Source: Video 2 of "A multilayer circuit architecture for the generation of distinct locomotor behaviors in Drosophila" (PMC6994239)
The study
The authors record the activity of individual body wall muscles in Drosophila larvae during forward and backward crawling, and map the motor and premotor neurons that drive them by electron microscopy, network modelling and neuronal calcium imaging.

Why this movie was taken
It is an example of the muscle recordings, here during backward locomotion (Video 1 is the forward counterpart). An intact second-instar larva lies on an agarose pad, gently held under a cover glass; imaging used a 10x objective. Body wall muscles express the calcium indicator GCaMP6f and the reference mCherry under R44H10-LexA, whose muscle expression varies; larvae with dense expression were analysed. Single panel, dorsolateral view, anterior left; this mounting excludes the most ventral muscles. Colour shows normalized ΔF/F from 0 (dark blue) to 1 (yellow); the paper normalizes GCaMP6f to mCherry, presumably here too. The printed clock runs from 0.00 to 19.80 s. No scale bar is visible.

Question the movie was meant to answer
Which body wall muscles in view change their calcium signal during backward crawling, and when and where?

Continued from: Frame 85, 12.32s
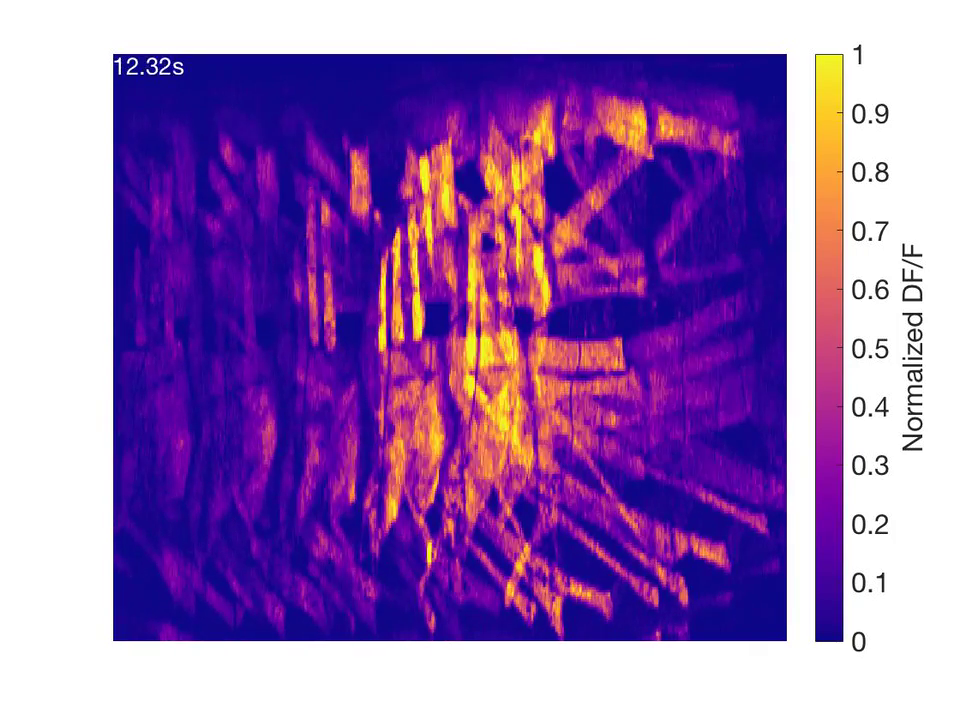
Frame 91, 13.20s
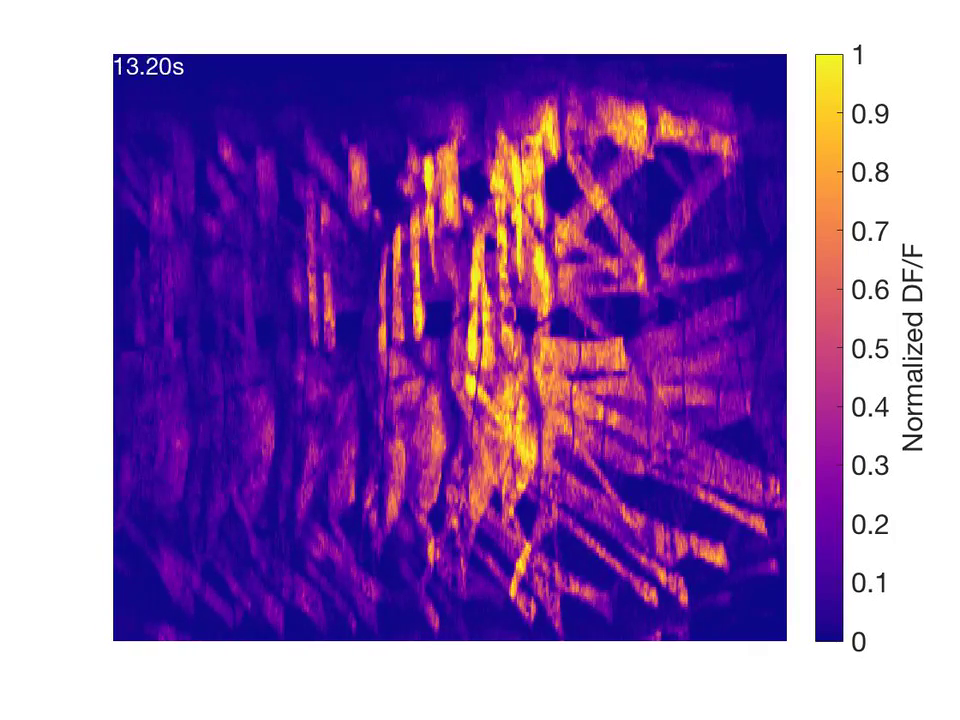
The wave now recruits the sixth visible segment's second oblique. This fibre, just starting to rise at 12.32 s, brightens along its length to about 0.5–0.6 by 13.20 s, crossing the oppositely slanted oblique that was already active. The fifth segment showed the same order about 1.4 s earlier, and in both segments the second oblique starts roughly 3 s after the first, so the two orientations probably receive differently timed premotor input that repeats from segment to segment. A fainter fibre parallel to it also appears across the dark gap, at about 0.4.

The seventh segment's longitudinals climb from about 0.15 to 0.2–0.3 on average, still behind its far-marginal muscle, and its oblique reaches about 0.25.

Behind the front, the fifth segment's transverse fibres stay near 0.9–1.0 while its longitudinals beside the gap dim. The fourth's longitudinals fall to about 0.4–0.6, and its transverse fibres now follow, two to about 0.6 while the rearmost stays near 0.9. Both segments fit longitudinal drive waning before transverse drive, although calcium and indicator decay blur the timing.

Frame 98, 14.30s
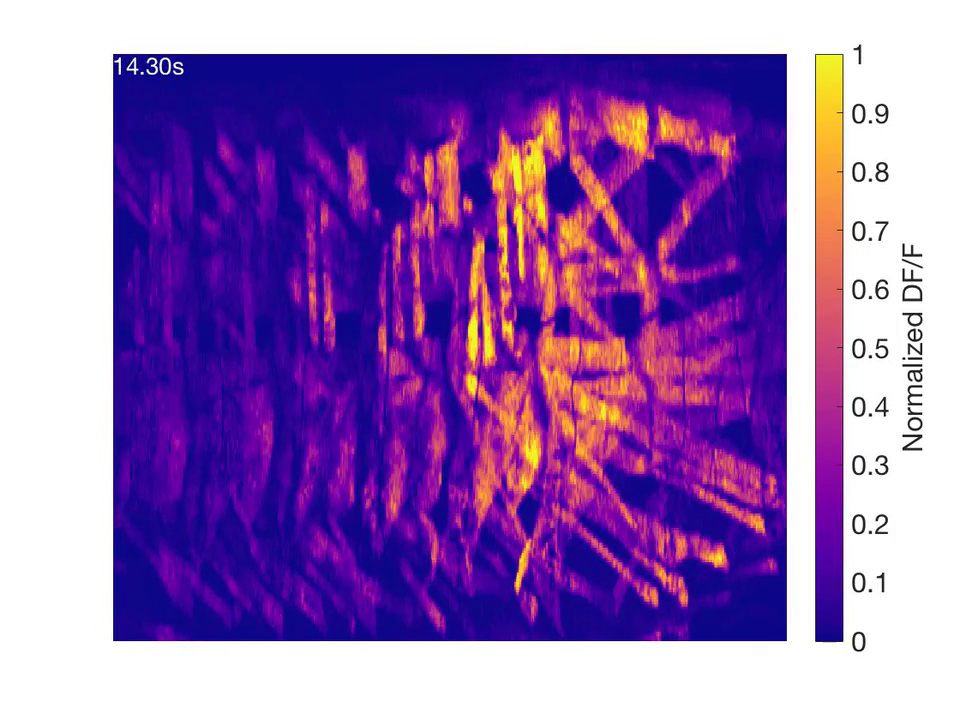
The wave is building up in the sixth and seventh visible segments while the fourth and fifth wind down. In the sixth, longitudinals beside the dark gap climb from about 0.6 to 0.7, with one band farther from the gap reaching about 0.8–0.9. Both crossing obliques strengthen to about 0.6–0.7, and the faint fibre across the gap rises to about 0.5–0.6. The sixth's transverse fibres remain indistinct, so its longitudinal and oblique motor drive again leads.

The seventh follows more weakly: its longitudinals average about 0.3 and its oblique about 0.35–0.4, with brighter stretches where it meets a narrow fibre at its lower end. All these rises are gradual, suggesting sustained, growing motor drive.

Behind the front, the fourth's front transverse fibres fall to about 0.3–0.4 while its rearmost keeps about 0.6, and its longitudinals drop to about 0.2–0.4. The fifth's longitudinals dim to about 0.7–0.8 in places, but its transverse fibres stay near 0.8–1.0, repeating the separate release seen in the third and fourth segments.

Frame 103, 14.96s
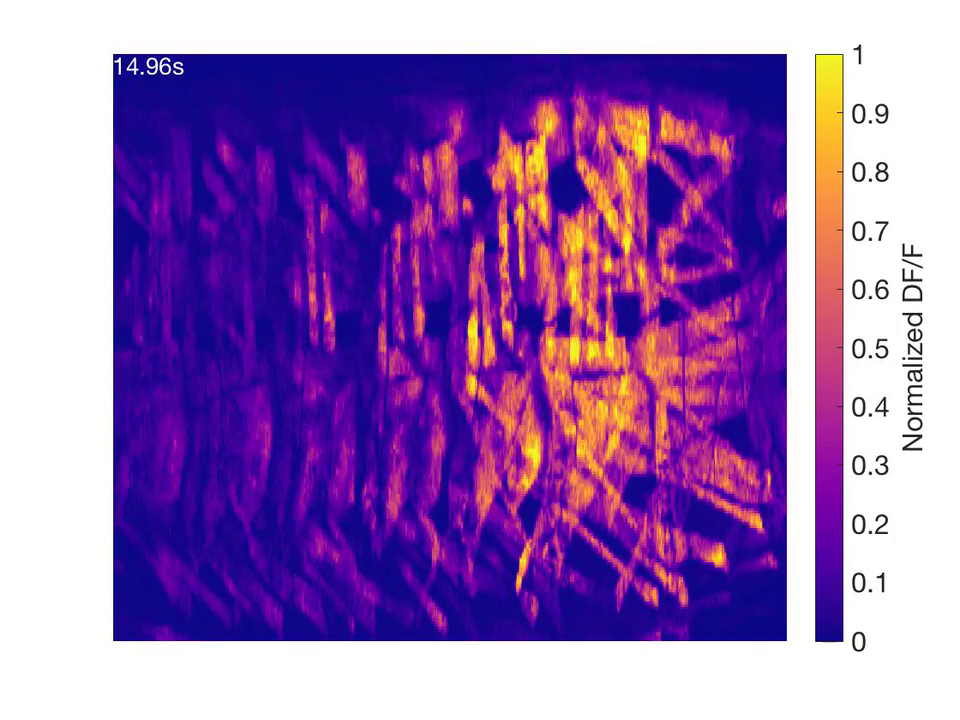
The sixth visible segment has entered its transverse phase, the fourth consecutive segment to do so strongly after its longitudinals and obliques. Narrow, probably transverse fibres, indistinct at 14.30 s, cross the dark gap at about 0.7–0.9 by 14.96 s. The front fibre's end shows over the longitudinals by about 14.5 s and its rear neighbours' ends follow within one or two frames, again fitting a delayed premotor command passed tailward about 3 s after the fifth segment. The sixth's longitudinals strengthen to about 0.8–0.9 at their brightest, yet the segment has so far shortened by only about a tenth, so movement still trails calcium.

In the seventh segment, the second oblique rises from about 0.1 to 0.35–0.4, crossing the earlier one about 3 s after it started; the order seen in the fifth and sixth recurs. Its longitudinals average about 0.35–0.4. A narrow strip along its front border also brightens, perhaps its first transverse fibre.

The fifth's transverse fibres fade quickly, from about 0.8–0.9 to 0.6–0.7, as the sixth's switch on, probably because their motor drive is waning.

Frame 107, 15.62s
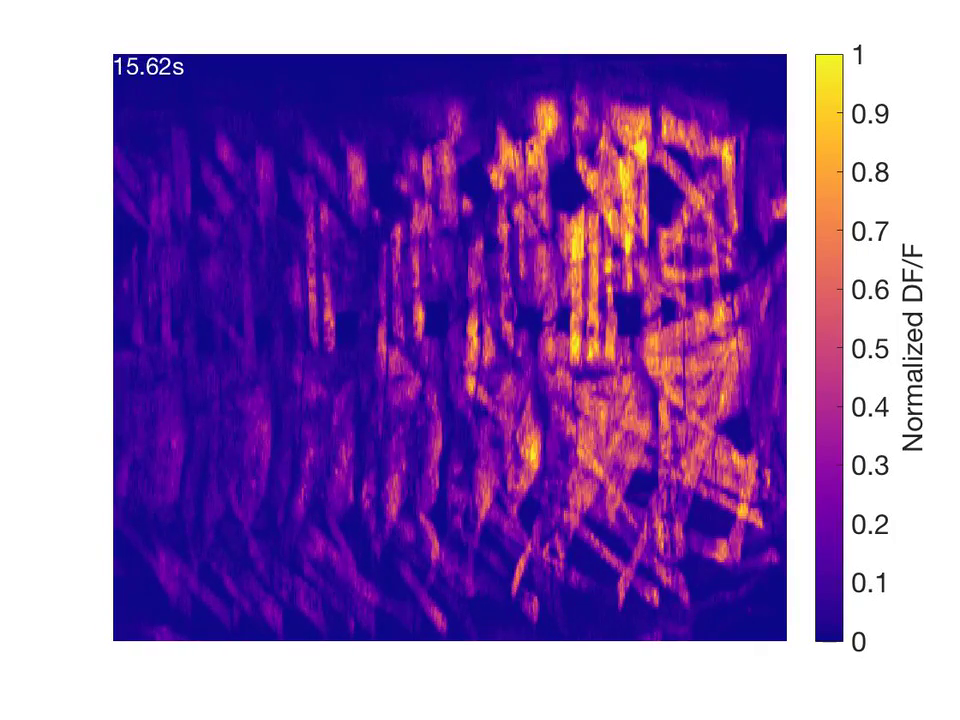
The sixth visible segment is shifting from longitudinal to transverse drive, while excitation concentrates in the seventh. The sixth's broad longitudinals fall from about 0.8–0.9 to 0.6–0.7 at their brightest, and its marginal obliques begin to dim, yet three narrow, probably transverse fibres crossing the dark gap stay near 0.7–0.9 and stand out as the surrounding muscle fades. This repeats the separate release seen farther forward and suggests that longitudinal motor drive is withdrawn first.

The seventh's longitudinals still climb, to about 0.4–0.5 on average, most strongly toward their rear ends. Between 15.40 and 15.62 s, a narrow fibre along its rear border, perpendicular to the body axis, starts to brighten near the far margin, reaching about 0.8–0.9 in places. A strip near the opposite margin also rises, more slowly. These may be transverse or segment-border muscles joining late, although sudden movement of that edge could contribute. If they are transverse, the front-first order may not hold here.

The fifth's transverse fibres fade to about 0.4–0.5, except for the lower end of the front one at about 0.7, completing the handover tailward.

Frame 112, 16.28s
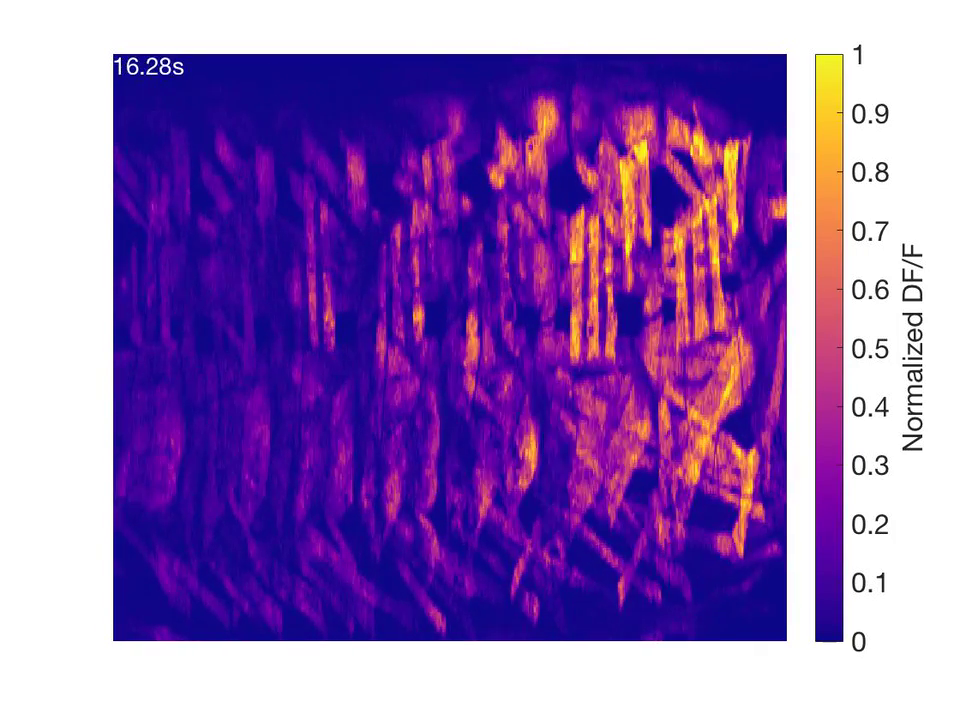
The wave has pushed the seventh visible segment into its transverse phase, the fifth segment in a row to follow this sequence. At least three narrow, probably transverse fibres, indistinct among its crossing muscles at 15.62 s, emerge by 15.84 s and reach about 0.7–0.9. They follow the sixth's by only about 1 s, against about 3 s between the fifth and sixth, so the command does not pass tailward at a fixed interval. The rear fibre is continuous at least as early as the front one, and the rear-border fibre had already brightened and now reaches 0.9–1.0. This weakens front-first recruitment as a general rule.

The seventh's longitudinals begin to dim in front, to about 0.5–0.6, while a slanted strip at their rear strengthens to 0.8–0.9, probably a separately driven oblique. The sixth's longitudinals fall further, to about 0.3–0.5, with its transverse fibres still at 0.7–0.8, again indicating separate release. Behind the seventh, the edge of the next segment rises from near 0.05 to about 0.2 on average, with a few fibres near 0.5, so the wave continues weakly to the limit of the view.

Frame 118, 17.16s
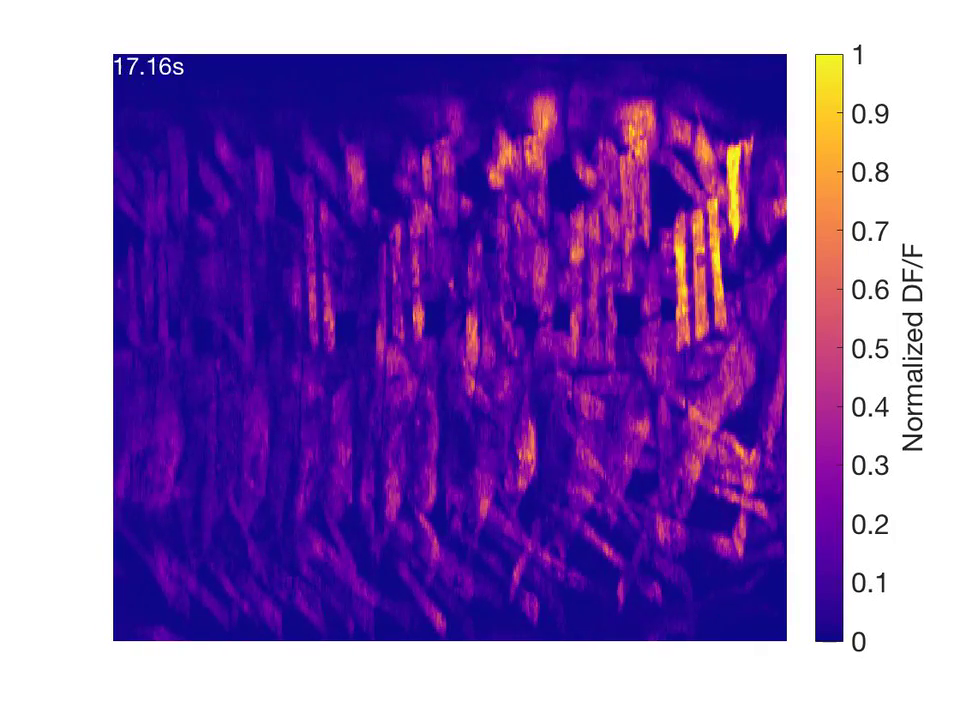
The seventh visible segment is losing longitudinal and oblique drive while its transverse drive persists. Its longitudinals and broad rear oblique fade steadily from about 0.6–0.9 to 0.4–0.6, while three narrow, probably transverse fibres strengthen to 0.9–1.0. This is the separate release seen farther forward.

The rear-border strips now separate. The one beyond the transverse fibres stays near 1.0 and is probably a segment-border muscle sharing their late drive. The one beside the longitudinals fades with them, so it is probably driven separately.

The sixth's transverse fibres roughly halve, from about 0.7–0.8 to 0.3–0.5, mostly by 16.94 s. Calcium and the indicator can therefore clear within about a second, so the fifth's transverse plateau of over 2 s probably reflected sustained motor drive rather than slow decay.

The weakly active edge of the segment behind the seventh stops rising and starts to dim, so the wave is probably ending, at least within view.

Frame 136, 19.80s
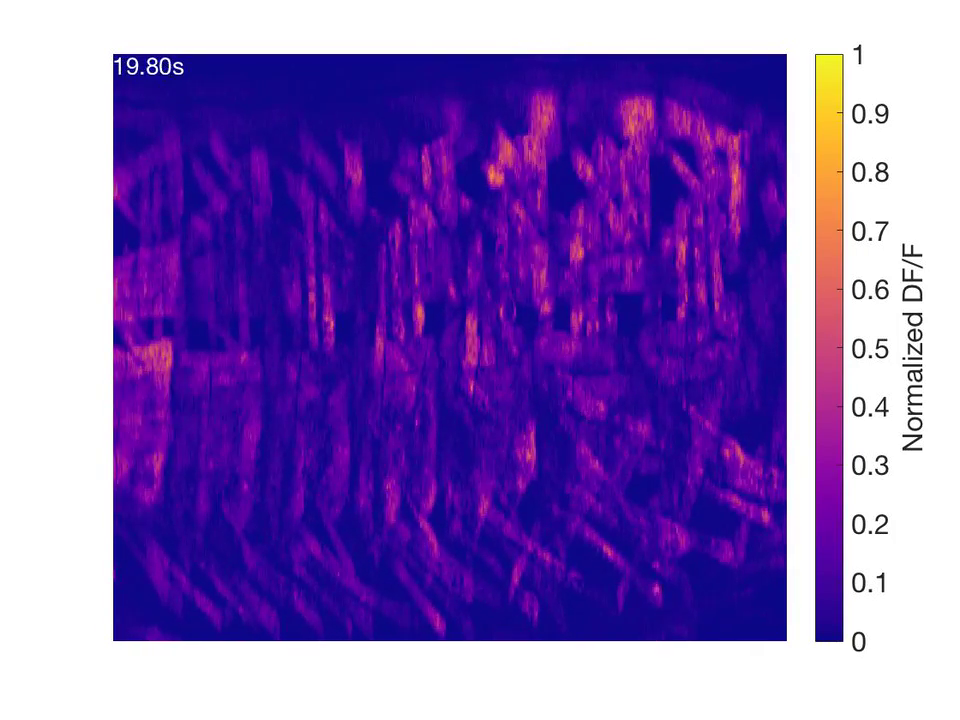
The first wave has ended in view, and a second is probably starting at the head end. The seventh visible segment's three transverse fibres lose drive together, falling from about 0.9–1.0 to 0.4–0.6 by 18.04 s and to about 0.3–0.4 by 18.5 s before levelling off. The segment-border muscle lags slightly, so its motor drive probably lasts a little longer. The halving within about a second matches the sixth segment's decay and supports sustained drive behind the earlier plateaus.

From about 17.4 s, the foremost segment's broad longitudinals brighten on both sides of the dark gap, slowly at first and faster after 18.7 s, to about 0.2–0.3, led by a strip beside the gap at about 0.5. The second segment rises only faintly, from about 18.7 s. As in the first wave, longitudinal drive starts in front, but the movie ends too early to confirm tailward spread.

Patches in the fifth and sixth segments' marginal muscles still read about 0.5 and decline slowly. They were below 0.15 before the wave reached them, so this is a residue of the wave, not baseline: calcium lingering in those muscles or a lasting shift in the ratio. Recovery therefore differs between muscles, since other fibres halved within a second.

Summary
Larval body wall muscles contract when glutamatergic motor neurons depolarize them and cytosolic calcium rises, so GCaMP6f reports which fibres are recruited. Here one head-to-tail wave, as expected for backward crawling, crossed seven visible segments and faded at the edge of the next. At 0 s most fibres were near rest. Longitudinal muscles in the two foremost segments switched on almost together by 2.64 s, the fourth was strongly active by 7.26 s, the fifth by 11.66 s and the seventh by about 15 s. Neighbouring segments overlapped, and shortening was gradual, trailing the longitudinal calcium rise: the fourth segment was about a tenth shorter by 8.36 s and a fifth shorter by 10.56 s.

Within each segment, longitudinal and several oblique muscles rose gradually, then narrow, probably transverse fibres switched on faster: the third segment by 9.2 s, fourth by 10.56 s, fifth by 12.32 s, sixth by 14.96 s and seventh by 15.84 s. Longitudinal calcium usually fell first, suggesting separately timed premotor input. Other work reports the same order in both crawling directions, with feedback neurons exciting transverse and inhibiting longitudinal circuits after a delay (PMC6572865). The seventh's transverse fibres had halved by 18.04 s. From about 17.4 s the foremost longitudinals rose again, probably starting a second wave.

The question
Longitudinal, oblique and probably transverse muscles all change their calcium signal, as do short, probably segment-border fibres that switch on with the transverse ones, most clearly in the fourth to seventh segments. Each segment peaks after the one ahead, with longitudinals and many obliques leading and transverse fibres following. The 7.26, 11.66 and 14.96 s frames show the active zone moving tailward; the 0 and 19.80 s frames show the mostly quiet states around it, although some marginal muscles stay near 0.5 after the wave.

The movie answers the question partly. Order and location by muscle group are clear, but overlapping fibres, variable expression and indicator kinetics prevent exact onsets or secure identification of every muscle. Ventral muscles are out of view, and this is one wave in one larva.

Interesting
First, the broad far-marginal muscle became strong before the other longitudinals in the sixth and seventh segments (averaging about 0.4 against 0.15 in the seventh at 12.32 s). In the seventh it also started about half a second earlier; in the sixth it did not start first but rose more steeply. Its motor neuron may receive stronger premotor input. Confidence is moderate, since expression and viewing angle could contribute. Test: identify the muscle, compare onsets across larvae, then silence candidate premotor neurons.

Second, oppositely slanted obliques in the fifth to seventh segments started one after the other, the second about 3 s after the first in each. They may belong to different recruitment groups. Confidence in the order is fairly high, in the circuit cause low. Test: image their motor neurons together and compare their inputs in the connectome.

Third, transverse recruitment took about 1.5 s per segment from the third to the fifth, about 3 s from the fifth to the sixth, but about 1 s to the seventh. Isolated nervous systems keep the order of the muscle groups without sensory feedback but with large variance in the delays (PMC4637366), so feedback or mechanical load may refine when the command advances. Confidence is low from one wave. Test: measure many waves, silence proprioceptors, and compare with fictive waves.

